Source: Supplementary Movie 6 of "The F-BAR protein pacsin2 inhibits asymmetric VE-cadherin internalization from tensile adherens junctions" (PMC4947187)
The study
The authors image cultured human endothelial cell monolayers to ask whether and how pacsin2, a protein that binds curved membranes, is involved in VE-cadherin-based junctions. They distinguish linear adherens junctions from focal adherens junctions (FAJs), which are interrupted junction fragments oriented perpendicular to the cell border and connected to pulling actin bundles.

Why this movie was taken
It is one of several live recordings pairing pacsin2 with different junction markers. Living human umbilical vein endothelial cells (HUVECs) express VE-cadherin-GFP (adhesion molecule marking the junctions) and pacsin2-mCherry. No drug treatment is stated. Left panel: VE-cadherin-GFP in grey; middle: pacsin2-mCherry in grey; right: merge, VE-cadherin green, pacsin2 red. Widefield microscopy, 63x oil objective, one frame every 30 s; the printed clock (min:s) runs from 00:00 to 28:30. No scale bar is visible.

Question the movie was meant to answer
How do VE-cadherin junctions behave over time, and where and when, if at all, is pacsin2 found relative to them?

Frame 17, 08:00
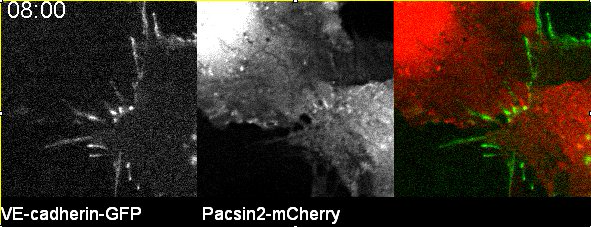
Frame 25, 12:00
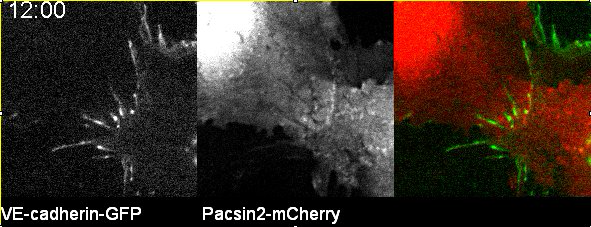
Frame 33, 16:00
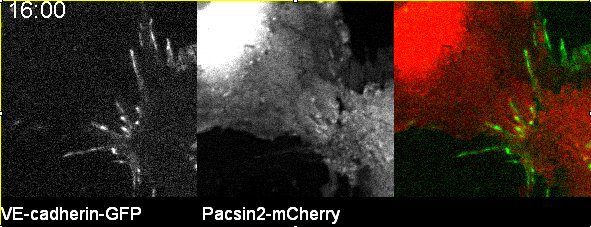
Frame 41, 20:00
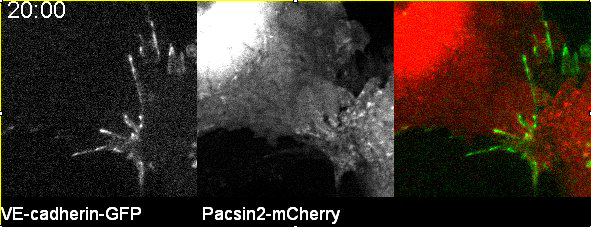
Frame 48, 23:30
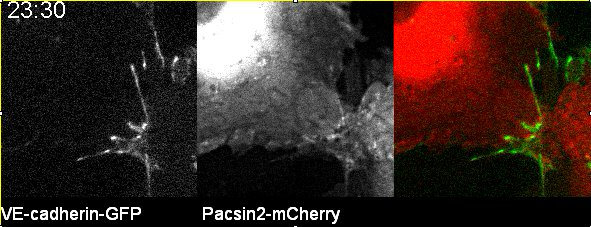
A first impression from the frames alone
Pacsin2 streak is lost shortly before a gap opens at the same strained site. A pacsin2 streak is present at 12:00 and persists at 12:30. It is gone by 13:30, small holes appear at about 14:00, and a slit has formed by 15:30 where VE-cadherin is weak. The order, loss of pacsin2 and then opening, is what one would expect if pacsin2 protects a loaded junction. Alternatively, the folds that recruit pacsin2 may simply be stretched flat just before separation. The gap later shrinks and reopens, so this site could serve as a natural assay. It is one sequence, and a widefield dark hole is not proof of a gap.

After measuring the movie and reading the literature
Junction slit opens as a pacsin2 streak fades
At one site in one movie, a thin line of the membrane protein pacsin2 between two blood-vessel lining cells fades while a slit opens beside it, but the fading came clearly first in only one of the five stretches of border measured, so the order is not established.

The test this claim needs, pacsin2 loss before opening across many gaps with an independent gap marker, gives at most a weak and setting-dependent signal, and acute removal of pacsin2 cannot be tested with these files.

In Supplementary Movie 6 two pacsin2-mCherry-expressing HUVECs meet beside a fan of focal adherens junctions. A pacsin2 line is clear from frame 23 to 26 (11:00-12:30). By frame 31 (15:00) a dark slit lies 4-6 pixels to its right, shrinks at frame 37 and widens at 39. That is one opening at one site.

The order is not clean. Averaged contrast dips at 13:00, recovers at 13:30-14:00 while small holes are already present, and falls mainly with the sharp opening at 14:30-15:00. Row by row, loss came clearly first in 1 of 5 stretches, coincided in 2, and the bright rim persisted beside the slit in 2. Small holes had also occurred nearby earlier. The comparison is partly circular because only pacsin2 shows the slit. VE-cadherin spots dim slightly and recover.

In Supplementary Movie 5, alpha-catenin shows gaps independently. One junction loses pacsin2 about threefold over three minutes with alpha-catenin steady, then a gap opens; another loses it at about the time of a gap; a third is ambiguous and already has dark spots while pacsin2 is full. Over 25 automatic openings, losses above 30% were 2 of 11 against 13% of controls at the first radius and 6 of 24 against 10% at the widest (p 0.04, uncorrected for five radii); median change never differed in the predicted direction. Both results are reported because they point different ways. By eye, thrombin and R50D movies show gaps without a visible preceding streak; endogenous pacsin2 is present there.

The leading account, an inference, is retraction of overlapping or folded margins, which removes the line and exposes the slit together. A test of overlap was undecided: excess intensity fits overlap in the bright zone but reaches its limit over the dim cell at frame 23, so some real enrichment, flattened under strain, is a close rival. Neither cause was tested.

The source paper reports dynamic recruitment, internalization after dissociation and reduced resistance after knockdown, not this gap; Fig. 4b, whose legend cites this movie, shows another recording. The nearest later work proposes junction rupture when PACSIN2 or EHD4 is missing. What remains new is only the timing of spontaneous local loss, and that is a hint from single junctions.

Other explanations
1. Pacsin2 protects the loaded junction and its loss permits opening (first reader), about 15%. Needed tests: pacsin2 loss before opening across many events; local removal of pacsin2. The first is weak, the second cannot be run on these files. For: Movie 5 junction B lost pacsin2 (3275 at f28, 1176 at f33, 976 at f34) with alpha-catenin flat (1886, 1839, 1705) and a gap at f34; some enrichment of losses at wide radii; knockdown lowers resistance. Against: 4 of 5 stretches here; dark spots beside Movie 5 junction A at f2, f3 and f6 with pacsin2 full; median pacsin2 change before opening no lower than controls at any of 5 radii (one-sided p 0.52-0.99).
2. Folds that recruit pacsin2 are stretched flat before separation, so loss reports strain without causing opening, about 30%. For: recruitment needs the curvature-binding domain; the f23 excess favours true enrichment; explains junction B equally well. Against: no force, actin or membrane read-out; persistence beside the slit in 2 of 5 stretches.
3. Optical or display effect with no gap, about 10%. Against: local, sharp, more than 10 frames, near empty-area level. A non-expressing cell filling the slit is not excluded.

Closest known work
Nearest: PMC8110786 (opened, passages): model in which asymmetric junctions lacking PACSIN2 or EHD4 elongate and eventually rupture; breaking was filmed in shEHD4 cells. Same: absence of the complex linked to rupture. Differs and left as new: spontaneous local pacsin2 change timed against one gap in untreated cells.
PMC4947187 (opened, source): internalization is promoted once pacsin2 dissociates; knockdown weakens the barrier. Differs: read-out is vesicles and resistance, not single openings.
PMC13404086 (opened, passages): SNX9 and dynamin-2 follow PACSIN2 to trigger internalization; membrane folds at these junctions. Differs: no gap timing in passages read.
PMC7815704 (opened, passages): overlapping intermittent lamellipodia close spontaneous gaps. Differs: no pacsin2 in passages read.
PMC12454053 (abstract only): gap/JAIL cycling under TNF-alpha.

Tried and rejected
A clean 'streak first, slit second' order: rejected (rebound at f28-29; 1 of 5 stretches). My first statement that Movie 5 shows no excess pacsin2 loss (11 px only) was too strong: with 20 and 25 px the excess is 5 of 21 (p 0.07) and 6 of 24 (p 0.04), uncorrected over five radii, with unchanged medians. The 11 px measure registers the losses at the f11 and f39 events but misses junction B, which moves through the circle. Overlap as sole cause of the streak: undecided. A loose alpha-catenin threshold merged the dim cell with gaps. Misregistration and repeated frames excluded. Not possible here: membrane marker, acute pacsin2 removal, gap rate after knockdown.

